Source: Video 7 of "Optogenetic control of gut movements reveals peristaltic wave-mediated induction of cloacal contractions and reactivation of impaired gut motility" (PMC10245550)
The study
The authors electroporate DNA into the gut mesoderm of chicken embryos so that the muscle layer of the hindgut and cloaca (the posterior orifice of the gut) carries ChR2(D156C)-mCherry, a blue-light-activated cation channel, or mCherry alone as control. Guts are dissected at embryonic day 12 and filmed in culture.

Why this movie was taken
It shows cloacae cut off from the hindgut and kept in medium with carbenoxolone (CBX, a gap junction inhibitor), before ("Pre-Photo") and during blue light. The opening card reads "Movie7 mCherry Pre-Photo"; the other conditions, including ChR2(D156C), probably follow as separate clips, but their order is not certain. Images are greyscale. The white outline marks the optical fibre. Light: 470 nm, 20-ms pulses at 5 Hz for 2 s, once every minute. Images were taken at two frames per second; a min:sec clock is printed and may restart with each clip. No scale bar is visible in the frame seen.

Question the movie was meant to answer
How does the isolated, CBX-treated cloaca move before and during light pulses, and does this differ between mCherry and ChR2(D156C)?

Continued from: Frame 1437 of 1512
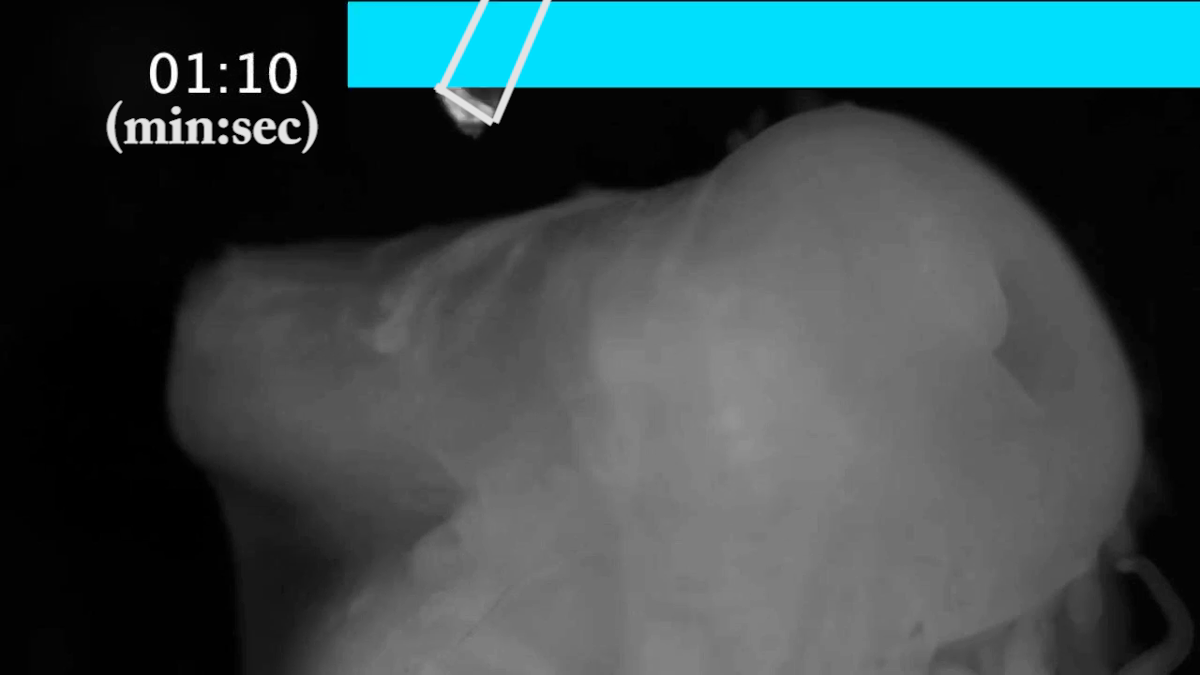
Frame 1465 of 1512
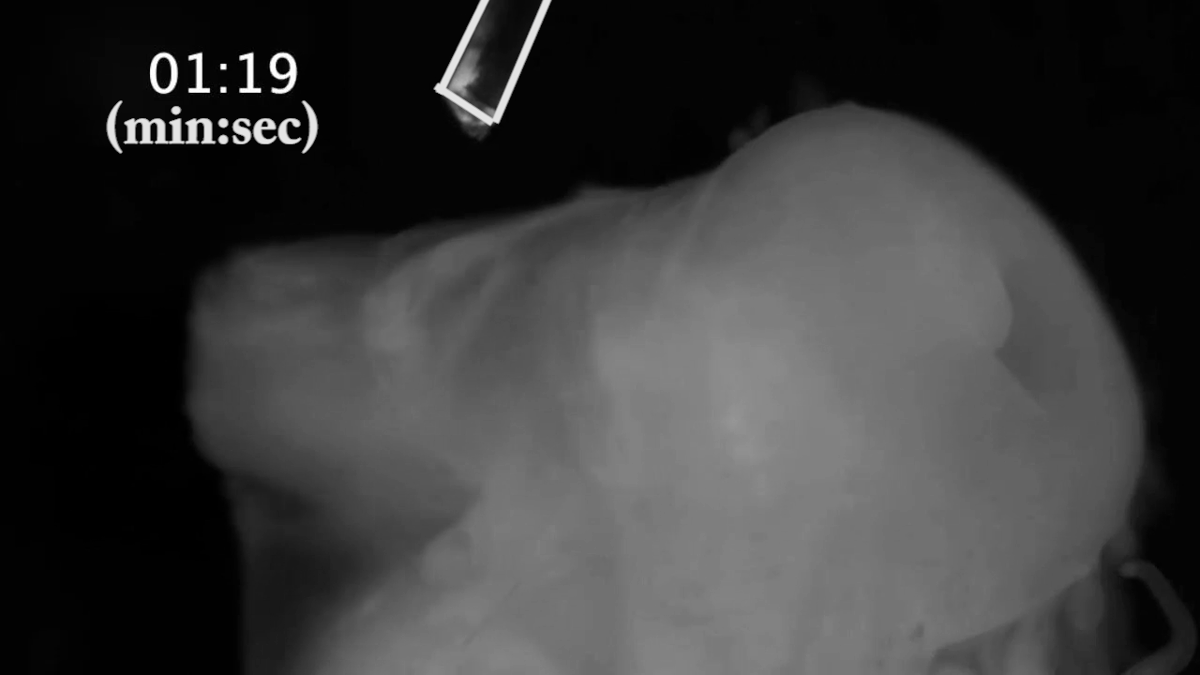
The ChR2(D156C) cloaca contracts again with its second light train. It is still extended at 1:10-1:11 with the light on; by 1:12, before the marker goes, the free end is pulling inward and lifting toward the fibre, and the wall folds gather into a broad ridge as before. The rounded end stays in place. Two contractions that each begin one to two seconds after train onset, from a quiet, low-tone wall, against no consistent response in the control, make channel-driven depolarization and calcium entry the best explanation. Two trains in one cloaca remain a small sample, and the similar unlit contraction at 0:34-0:37 shows that this muscle can still fire unaided.

The lift peaks around 1:13-1:14 and is lost by 1:17, yet the end remains drawn in and the ridge persists at 1:19, repeating the order seen after the first train. Force therefore probably fades sooner in the muscle that bends the chamber than in the muscle that shortens it, or opposing muscle joins later and straightens the bend. Despite carbenoxolone, the wall contracts together, as expected if many cells are lit directly, but residual coupling or nerves could contribute.

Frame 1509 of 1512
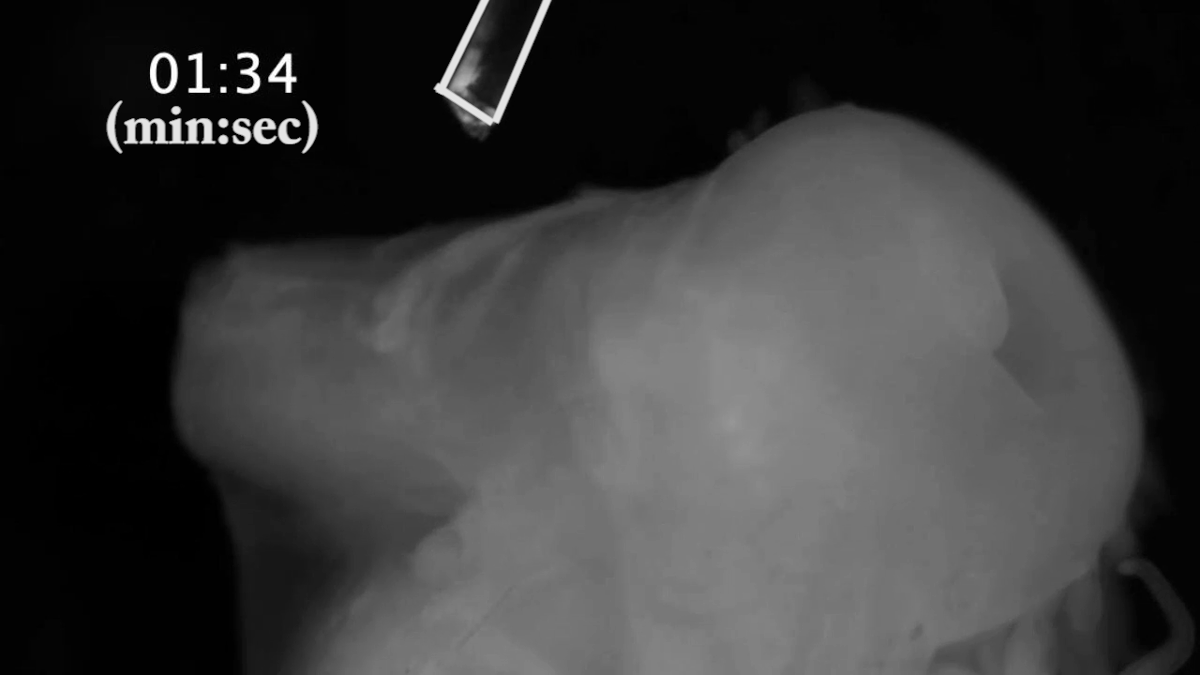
The ChR2(D156C) cloaca releases its second light-associated contraction. The free end pushes back outward, quickly to about 1:23 and then very slowly to 1:34. The broad ridge thins into narrower folds while the rounded end stays put, so the shortened wall is being drawn out again. The end hardly drops away from the fibre, because the bend had already gone by 1:17. This supports the earlier idea that bending and shortening fade at different rates.

Calcium is probably falling as channels close and the muscle repolarizes, leaving elastic recoil to lengthen the wall. Half of the inward pull is lost about 11 seconds after this train began, compared with about 16 seconds after the first, so the two share the same order of events but the second is shorter.

As the movie ends, both cloacae have contracted spontaneously in carbenoxolone, the channel-bearing one even between its trains, but only that one contracted promptly with both trains. Directly driven muscle is the best explanation, although one cloaca per condition and two trains each cannot establish how general this is, or how completely the drug blocked coupling.

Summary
The cloaca's wall probably moves when depolarization raises smooth muscle calcium; elastic recoil then re-extends it. Both isolated cloacae contracted repeatedly on their own in carbenoxolone.

The unlit mCherry control was quiet to about 0:11, then contracted five times (peaks near 0:20, 0:28, 0:39, 0:47 and 1:02), relaxing only partly between, and unbent by 1:31. In its illuminated clip it jerked at 0:03-0:05, before any marked light, lifted gradually around the first train (0:10-0:12), then contracted in growing bouts to 0:50-0:53 and 1:01-1:05. It was already relaxing when the second train arrived (1:10), and only the rim of its opening twitched afterward.

The unlit ChR2(D156C) cloaca contracted from 0:17, with peaks near 0:22, 0:38, 0:55, 1:15 and 1:35-1:42, then slowly lost tone to 2:04. In its illuminated clip it stayed still to 0:11, pulled inward and lifted by 0:12, and re-extended mainly between 0:20 and 0:29. It contracted again without light at 0:34-0:37, relaxed, and contracted once more by 1:12 with the 1:10 train. Channel current probably depolarized the muscle and let calcium in.

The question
The movie answers partly. Before light, both cloacae bend and relax repeatedly, every 8-20 seconds or so (mCherry, frames 77-353; ChR2(D156C), frames 781-1153), so carbenoxolone does not abolish movement. During illumination, the ChR2(D156C) cloaca starts to contract one to two seconds after both train onsets, from a quiet, extended state (frames 1257-1269 and 1437-1465). The control shows no consistent response: a lift that also begins within about a second of one train, but is slower and part of a series already under way (453-633), and relaxation through the other (633-701). The two therefore differ as expected for directly driven muscle. The light-associated contractions were no faster or larger than the same cloaca's unlit ones, and another came between the trains, so the evidence is timing and repetition, not strength. One cloaca and two trains per condition, and no measure of gap junction block, leave generality and the role of coupling open.

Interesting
1. After both trains, and in the unlit contraction between them, bending vanished within a few seconds while inward shortening lasted longer. Differently oriented muscle may relax at different rates, or opposing muscle may join late. High confidence in the movement, low in the cause. Test: track wall strain while imaging calcium in each muscle layer.

2. The ChR2(D156C) wall lost half its shortening 11-16 seconds after train onset, although D156C has a much prolonged open state (PMC8909857). Calcium channels may inactivate, or potassium currents may repolarize the muscle, while some channels stay open; the contraction at 0:34-0:37 could be a late effect of such current or simply spontaneous. Moderate confidence in the timing, low in the mechanism. Test: record membrane voltage, and close the channels with longer-wavelength light.

3. Isolated E12 cloacae were reported to cease their strong contractions once cut from the hindgut (PMC8874353), and the isolated cloaca in the same paper's Movie 5, whose card names no drug, is almost still before light. The vigorous unlit movement here may therefore be promoted by carbenoxolone, for example by releasing local pacemakers from each other or by another drug target; Movie 6 also shows more movement after the drug. Low confidence, as specimens and magnifications differ. Test: film the same isolated cloaca before and after carbenoxolone, and repeat with tetrodotoxin to block nerves.

